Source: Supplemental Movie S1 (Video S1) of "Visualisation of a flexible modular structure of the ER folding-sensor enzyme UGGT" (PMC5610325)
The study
UGGT is a roughly 160-kDa endoplasmic reticulum enzyme that adds glucose to incompletely folded glycoproteins. It has been putatively divided into a 125-kDa N-terminal folding-sensor region and a 35-kDa C-terminal catalytic domain. The authors study its structure by crystallography, X-ray scattering, electron microscopy and high-speed atomic force microscopy (AFM).

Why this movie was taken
It is the typical AFM recording (Sample #10) of purified, recombinant full-length UGGT from the thermophilic fungus Thermomyces dupontii. No cells are filmed. The protein carries an N-terminal His6 tag, which binds it to a Ni2+-treated mica surface in buffer with 2 mM CaCl2, at room temperature. There is no fluorescence; in AFM, brighter usually means higher above the surface. The red dot, blue dot and white line are overlays, apparently marking two tracked positions in the molecule; the available text does not say which part each colour marks in this movie. Single panel, 10 frames per second, clock 0 to 47.8 s, scale bar 10 nm.

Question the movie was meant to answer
What shape does a single tethered UGGT molecule have, and do its parts change position relative to each other over time, and if so how?

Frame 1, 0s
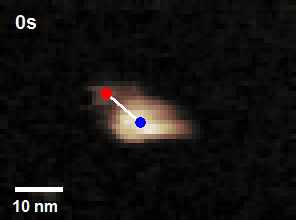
A single UGGT molecule sits tethered to mica, probably through its N-terminal His6 tag, and already shows two unequal parts: a tall, elongated main body and a much lower lobe projecting from one side. In the ER, UGGT acts as the folding checkpoint of glycoprotein quality control. Its large N-terminal region is thought to sense incompletely folded clients, and its smaller C-terminal domain transfers glucose from UDP-glucose to their N-glycans, which sends them back to the calnexin/calreticulin chaperones. One enzyme must serve clients of many shapes, so flexibility between sensor and catalytic domain would be useful. That is the idea this recording can test.

Here the enzyme is alone, with calcium but no stated client or sugar donor, so any motion would be intrinsic or driven by heat, surface and tip rather than catalytic turnover. The molecule spans roughly 20 nm, somewhat widened by the tip, and the two tracked positions, one in each part, lie about 9 nm apart, so the lobe is extended but still joined to the body. The size difference makes it tempting to call the low lobe the catalytic domain, but that is a guess; its low height could also reflect how it lies on the surface. One frame cannot show whether the joint is flexible.

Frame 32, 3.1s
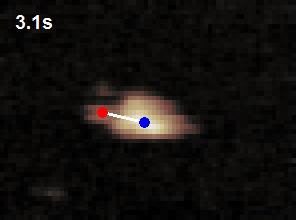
The smaller lobe is swinging widely and quickly about its connection to the main body, so the joint that one frame could not test does appear flexible. The line between the tracked points wanders between about 13° and 67° relative to the body's long axis, mostly near 20-45°. Several turns take a single 0.1 s frame: from 15° to 44° and back to 18° at 1.1-1.3 s, and from 39° to 67° and back to 26° at 2.1-2.3 s. The separation varies less, about 6.5 to 9.5 nm, with no steady opening or closing. The body keeps nearly the same place and long axis, so rotation of the whole molecule cannot explain this.

Such reversals without client or sugar donor suggest a thermally driven hinge or linker rather than a catalytic stroke, though pushing by the tip could contribute. Because the lobe can leave and return between neighbouring frames, its true motion is probably faster than 0.1 s; a faint patch near its starting position at 3.1 s may mean that it also moved while being scanned. The steadier body fits being the anchored part, but does not prove which domain it is.

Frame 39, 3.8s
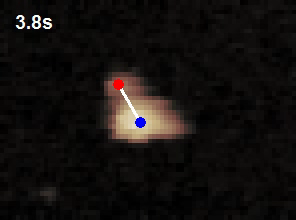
The smaller lobe sweeps through almost 50° again, inside the wide arc it has already used, and ends with another single-frame hop. The line between the tracked points steepens from 13° to about 53° by 3.4 s, falls back to near 30° within 0.1 s and stays there through 3.7 s, then jumps from 26° to 60° by 3.8 s. The separation stays within about a fifth and is nearly the same at both ends, so the lobe mainly pivots rather than being pulled out or docking.

Irregular reversals fit thermal wandering about a flexible connection. A lobe free in solution would probably cross this arc far faster than a frame, so the visible positions may be pauses where mica holds it briefly; the tip could also nudge it. By 3.2 s the lobe covers the faint patch seen at 3.1 s, which supports movement during scanning. The body stays in place, but its highest region shifts toward the lobe side when the lobe is steep at 3.8 s and its tapered end shortens, perhaps through slight tilting or internal flexing.

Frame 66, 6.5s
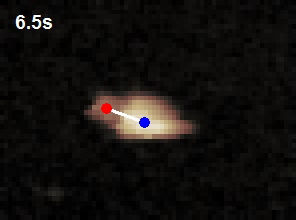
The smaller lobe now spends much of its time steep and reaches about 75°, the steepest angle so far, so the joint allows it to stand almost across the body's long axis. From 3.8 s the line between the tracked points drops to about 29° in one frame, then wanders mainly between 25° and 50°. At 5.3-5.6 s it flickers from 55° to 21°, 58° and 23° in successive frames. It then climbs over three frames to 67° and 75° at 5.8-5.9 s, stays near 45-60° until 6.3 s and sinks to 20° by 6.5 s. The angles spread over the whole arc rather than falling into two fixed directions, which fits a loose joint better than a two-state switch.

The lobe breaks into offset strips at 5.6 s and is stretched into a wide bar along the scan lines at 5.9 s, as expected if it moved between lines, so those tracked points are average positions. The separation shortens to about 6 nm at 5.4 s, when the lobe blends into the body, and recovers at once.

The body's highest region tends to lie nearer the lobe when the lobe is steep, as at 5.9-6.0 s, and toward the tapered end when it is low. That hints at coupled tilting or flexing within the body, though scanning could contribute.

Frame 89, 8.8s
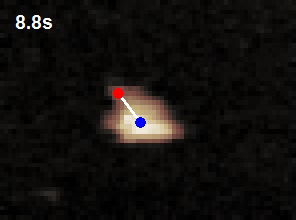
The smaller lobe keeps hopping between low and steep positions, with in-between angles common, so a continuous range of orientations fits the joint best. The line between the tracked points rises from about 18° to 62° at 6.6-6.8 s, halves by the next frame, then flickers between about 27° and 53° until 7.5 s and hovers near 30-40°. It dips to 14° at 8.4 s and springs from 18° to 57° between 8.5 and 8.6 s, staying above 50° to 8.8 s. Reversible wandering without a repeating stroke again fits thermal motion, with drag from mica or the tip possibly slowing it.

The separation stays mostly between 6.5 and 9 nm except at 6.9 s, when it is more than a third longer than average. The lobe is then faint and broken, so its position is uncertain: the linker may have stretched, but movement or lifting during scanning is as likely. It fragments again at 8.4 s.

The body again looks taller on its lobe side when the lobe is steep, at 7.3 and 8.8 s, and by 8.8 s the tapered end has drawn in. This supports a loose coupling through tilting or flexing.

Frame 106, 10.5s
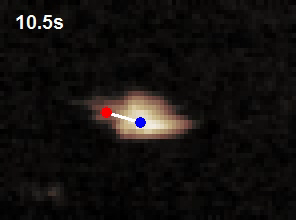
The smaller lobe first steepens to about 62° and then drops to 20° within a single frame, at 8.9-9.0 s, one of its largest turns so far. It then lingers at low-to-intermediate angles, again more like wandering about a flexible joint than a repeating stroke. The line between the tracked points mostly reads 12-36° from 9.0 s, with the lobe far extended and nearly in line with the body at 9.5 s, a brief rise to about 43° at 10.3 s, and 17° at the end.

From 9.6 to 10.2 s the lobe often blends into the body's outline and the separation is up to a fifth shorter than at 9.1 s; it is shortest at 10.4 s, about 6 nm. By 10.5 s the lobe stands apart again, so this may be loose, reversible closing rather than docking, or tip blurring. At 9.9 s low material appears on both sides of the tracked point, so the lobe probably moved mid-scan and its angle is uncertain.

The body has a high spot on its lobe side at 8.9 s, when the lobe is steep, while its tapered end is still long at 9.6 s, so the lobe-side height seems tied to the lobe more than the tapered end is.

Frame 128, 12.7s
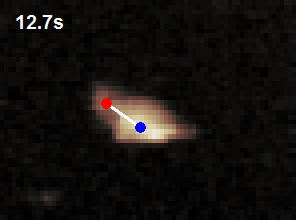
The smaller lobe dips until it lies in line with the body, the lowest position so far, then springs back up, which widens the joint's range without revealing a repeating stroke. The line between the tracked points goes from 26° to about 0° in one frame at 10.7 s, reads 8° at 10.9 s and jumps to 35° at 11.0 s. It rises from about 25° to 48° at 11.4-11.5 s, eases through 30-38°, sags to 20° by 12.1-12.3 s and ends near 35°.

At 11.2 s the lobe merges with a rounder body, and by 11.4 s the separation is only about 5 nm, more than a third shorter than at 10.9 s. It lengthens again in the next frame. This resembles the earlier brief closing, so the linker probably lets the lobe fold in as well as pivot, although tip blurring could exaggerate the contact. At 11.5 s low material extends both above and beside the tracked point, so the lobe was probably moving during that scan.

The link between lobe angle and body height is only a tendency: at 12.7 s the lobe is fairly steep, yet the highest region lies toward the tapered end. The body probably flexes or rocks partly on its own.

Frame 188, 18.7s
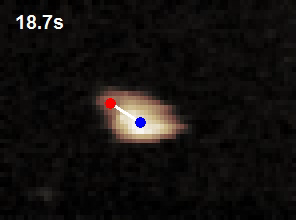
The smaller lobe becomes much calmer, as if the joint were temporarily restrained. It makes one last steep excursion to 53° at 12.8 s and is back at 29° in the next frame. From then to 18.7 s it stays between about 8° and 41° and never turns 25° in one frame, in contrast to the frequent hops before 11 s. It is steadiest from about 14 to 16 s, lying low near 19° with a scatter of only 3°, close to what one image pixel of the tracked point would give. It then drifts higher, around 25-30°, with small swings to about 40° at 17.7 and 18.6 s.

Weak contact with the body, a shallow minimum in the joint's energy or sticking to mica could each damp the lobe; the frames do not say which. During the calm the lobe is first a broad, low shelf beside the body. Later only a narrow tip projects, and at 18.7 s it merges into the body's rim. The separation fluctuates between about 6 and 9.5 nm without steady shortening, so partial overlap, lobe rotation or tip blurring fits better than firm docking.

The body rounds up at 17.7 s as its tapered end draws in, then that end partly returns, suggesting reversible flexing or rocking.

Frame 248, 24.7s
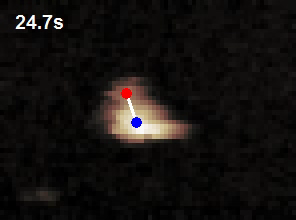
The smaller lobe stays restrained for almost the whole interval, then breaks out abruptly. From 18.7 to 24.6 s the line between the tracked points stays within about 8-43°, centred on 26°, and no single-frame turn exceeds about 23°, so the calm that began near 13 s has lasted more than eleven seconds. Between 24.6 and 24.7 s the lobe flips from 32° to 71° in one frame, close to its steepest position so far. The suddenness suggests release from a weak hold, such as a mica contact, lobe-body contact or a joint energy minimum, though a push from the tip is also possible.

The calm is not firm docking. The lobe projects again by 20.7 s, blends into a rounder body at 21.7 s with the separation a third shorter, and recovers within a second, so the linker still seems able to fold in and out while large pivoting is suppressed. The body shows two high spots at 21.7 s, perhaps from internal flexing. At 24.7 s its tapered end is long despite the steep lobe, so that end does not simply follow the lobe.

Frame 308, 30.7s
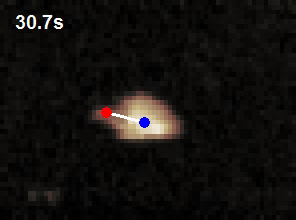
The smaller lobe has regained its freedom and visits the steep position repeatedly, in two bursts separated by a calmer spell. In the first it falls from 71° to 18°, rises to 64° and falls to 20° in successive frames at 24.7-25.0 s. It then wanders mostly between 13° and 44° until 29.7 s. In the second burst it jumps from 18° to 58° in one frame, stays above 45° for six frames with peaks of 74° at 30.0 and 30.3 s, and drops to 19° in the next frame, ending near 14°. The half-second stay shows that the steep orientation can be held briefly. Hops, unequal pauses and returns still look like wandering rather than a repeating stroke.

Reach changes too. The separation shrinks by about a third from 25.7 to 28.7 s as the lobe tucks against the body, then grows by nearly half within a second as the lobe projects again, although partial overlap and tip blurring make these lengths approximate.

The body shows a second high spot on its lobe side at 28.7 s, with the lobe tucked, and again around 30.0 s, with it steep. Lobe contact, tilting or internal flexing could raise that side.

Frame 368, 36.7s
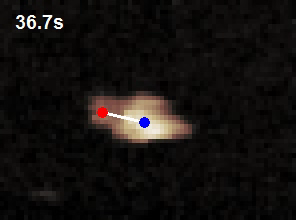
The smaller lobe explores its widest range so far, swinging from steeply across the body to past its long axis on the other side. The line between the tracked points goes from 39° to 74° and back to 15° in successive frames at 31.6-31.8 s. At 33.0-33.3 s it drops from 36° to about -15°, with the lobe low beside the opposite flank, then returns through 0° to 43°. It stands near 62-64° at 33.8-33.9 s, lies low and extended at about 6-26° for most of the next second and a half, and hops between 10° and 56° at 36.0-36.2 s before ending at 14°. The arc thus covers about 90°, and the varied, reversing turns favour thermal wandering over a stroke, with mica and tip still possible influences.

Reach also varies most here, from about 4.5 nm with the lobe over the body at 33.8 s to more than 10 nm at times from 34.3 to 36.1 s. The longest values are doubtful: at 36.1 s the tracked point sits on a faint scrap while material bulges above the body, so the lobe probably moved mid-scan.

The body shows a second high spot on its lobe side at 31.7 and 33.7 s, both with a fairly steep lobe, which supports a loose link between swinging and flexing, contact or tilting.

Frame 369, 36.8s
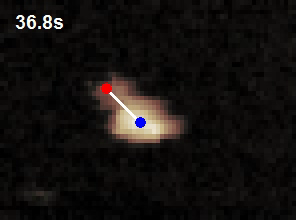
The smaller lobe pivots steeply upward within a single 0.1 s frame, the same kind of quick hop it has made many times when free. The line between the tracked points turns by about 30°, from 14° to 45°, and the low shelf the lobe formed beside the body is largely vacated. The real crossing may be faster still, since the scan shows only one position before and one after. Quick hops between pauses are what thermal motion would give if mica, lobe-body contact or the tip intermittently holds or nudges the lobe.

Reach grows by only about an eighth, so this is mainly rotation with the linker already extended. The lobe's outline is ragged, and it may still have been moving during the scan.

The main body stays anchored, but its height spreads toward the lobe and its tapered end draws in slightly. That fits the loose link between lobe angle and lobe-side height, though the highest spot remains toward the tapered end.

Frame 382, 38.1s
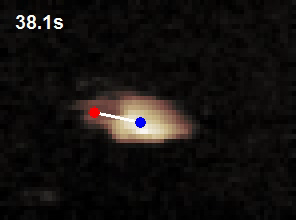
The smaller lobe drops from its steep position, hovers at an intermediate angle, then swings low and extends again, showing a pause of about a second between two faster moves. The line between the tracked points falls from 45° to 29° in one frame, stays within roughly 27-43° through 37.9 s, then drops through 22° to about 12° by 38.1 s. Such unequal pauses fit thermal hopping, with mica, the tip or brief lobe-body contact possibly holding the lobe.

Reach shortens by about a quarter during the pause and is almost fully recovered at 38.1 s, again suggesting reversible folding of the linker. Faint low material above the lobe at 38.1 s may be a trace of movement during that scan.

The body gains a second high spot on its lobe side at 37.4 s, just as the lobe reaches about 40°, weaker at 37.7 s and gone by 38.1 s when the lobe is low. This again follows the lobe's angle, as in earlier steep positions, so contact or tilting as the lobe swings over that flank is a likely cause, though internal flexing remains possible.

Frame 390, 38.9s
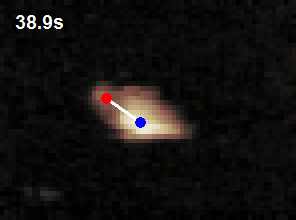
The smaller lobe hops back up and settles near the intermediate angle where it paused from 37.0 to 37.9 s, so this orientation may be a weakly favoured resting place. The line between the tracked points turns from 12° to about 32° by 38.2 s, slips to 20° for one frame, then stays within roughly 30-35° from 38.4 through 38.9 s. A shallow joint energy minimum or a sticky patch of mica could explain the return.

The hop is not clean. At 38.2 s part of the lobe still lies low beside the tracked point, and at 38.4 s it curls into a hook over the body's flank that is gone by 38.5 s. The lobe probably moved during those scans, perhaps briefly steeper than the line shows.

Reach still varies during the pause: it falls to about 7.4 nm at 38.5 s and recovers to about 10 nm by 38.8 s, so folding can occur with little pivoting, although the tracked points shift by whole image pixels and part of this is measurement scatter.

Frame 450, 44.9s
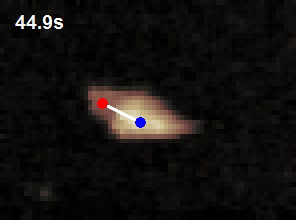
The smaller lobe makes one more wide excursion and then becomes still. It drops to about 14° at 39.2 s, climbs through 35° to 60° at 39.4 s, stays near 55° and well extended at 39.5 s, and falls back to 33° and then 18° by 39.7 s. After a last dip to 18° at 40.0 s, the line between the tracked points stays within about 23-36° in every frame to 44.9 s, centred near 30°, and no hop out and back occurs. The scatter of under 4° is about what one image pixel of the tracked point would give, so I would not call it swinging.

This is the second long calm, after the one from about 13 to 24.6 s, and both began shortly after a steep excursion and a return. The earlier calm was steadiest near 19°, lower than here, so a single preferred joint angle is not obvious; sticking to slightly different places on mica, weak lobe-body contact or more than one shallow joint minimum could explain both.

The body is less settled. Its lobe-side high spot is visible at 39.9 and 42.9 s although the lobe is barely turning, and by 44.9 s its height is lower and more even, perhaps through slight flexing or rocking, or changed tip contact.

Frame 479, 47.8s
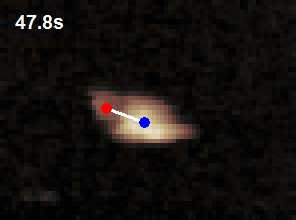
The smaller lobe stays parked near its intermediate orientation to the end of the recording, so it has made no large swing for almost eight seconds, since about 40 s. The line between the tracked points stays mostly near 26-36° in every frame, with a brief 39° at 45.3-45.4 s and about 20° at the end. These differences reflect shifts of about one image pixel, and the lobe's outline barely moves. A long stillness after such free swinging suggests that something holds the lobe, probably mica, a joint energy minimum or contact with the body.

The body regains bright high spots by 45.4 s, so its flatter look at 44.9 s was temporary, perhaps from slight flexing or tip contact.

Over the whole movie, this UGGT behaves as a steadier main body joined flexibly to a smaller lobe, which ranges over about 90°, sometimes folds inward, and alternates between restless spells of single-frame hops and calm spells of several seconds. With the N-terminus tethered, the steady body is probably the folding-sensor region and the lobe the catalytic domain. Such mobility could help one enzyme reach glycans on clients of many shapes, but no client is tested here. Crystal structures of a related UGGT instead show the catalytic domain packed tightly against the sensor, and its authors suspect that AFM disrupts this contact (PMC8024514).

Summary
UGGT adds glucose to incompletely folded glycoproteins in the ER, so mobility between its parts could help one enzyme serve clients of many shapes. Here one molecule, without stated client or sugar donor, behaves as a steady, tall main body flexibly joined to a lower, smaller lobe. The lobe alternates between restless and calm spells. From 0 to about 11 s it hops irregularly, often by 25-45° between frames 0.1 s apart, and reaches about 75° at 5.9 s. From about 13 to 24.6 s it is restrained, within about 8-43°. It then breaks loose in one frame (32° to 71° at 24.6-24.7 s) and makes its widest swings from 24.7 to 36.8 s, from 74° (30.0, 30.3, 31.7 s) to about -15° (33.1 s). After a last excursion to 60° at 39.4 s it stays near 30° from about 40 to 47.8 s. Most steep visits last one frame, the longest about half a second. The lobe also tucks in and extends again. Irregular reversals fit thermal wandering, with mica or the tip possibly holding or pushing the lobe, better than a catalytic stroke.

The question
Partly answered. Shape and relative motion are clear: at 0 s the molecule is about 20 nm long, with a large body and a smaller lobe about 9 nm apart between tracked points. The lobe changes position while the body keeps roughly the same place and long axis (compare 0, 5.9, 30.0, 33.1 and 47.8 s). The line between the points spans about 90°, without a dominant rhythm. The lobe is probably the C-terminal catalytic domain. Here, with the N-terminus tethered, the large body stays put; in the paper's companion recording with a C-terminal tag (Movie S2), the small lobe stays put in the picture and the large body swings around it, although image alignment could add to that. Not answered: the three-dimensional motion (AFM gives a top view), the true speed, since the lobe often crosses its arc within one or two frames, and whether this range exists in solution. In crystal structures of *Chaetomium* UGGT the catalytic domain is packed tightly against the sensor region, and the authors argue that AFM probably pulled the two apart (PMC8024514).

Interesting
1. The lobe switches between restless and calm spells: calm at about 13-24.6 s and after 40 s, restless before and between. The switching is fairly certain, its cause is not. The lobe was steadiest at about 19° in the first calm and 30° in the second, which suits sticking to different spots or several shallow joint states better than one fixed conformation. Compare spell lengths across molecules, surfaces, tether positions and tip forces, and use single-molecule FRET in solution.

2. The side of the body facing the lobe looks taller when the lobe is steep (5.9, 8.9, 30.0, 31.7 s), a moderate tendency over the whole movie that does not depend on reach, while the tapered end hardly follows. The lobe may press on or lift that side as it swings, or the sensor region may flex with it. I have low confidence, because line-by-line scanning could do the same. Image the isolated N-terminal region, then add a misfolded glycoprotein.

3. Is this a native hinge or a contact loosened by the tip? Deliberate tip disruption (Movie S3) turns the molecule into a chain of separate blobs, which never happens here, so gross damage is unlikely; a subtler loss of the sensor-catalytic contact is not excluded. Crosslink the two parts across that contact, or vary the tip force, and see whether swinging and glucosylation activity change.

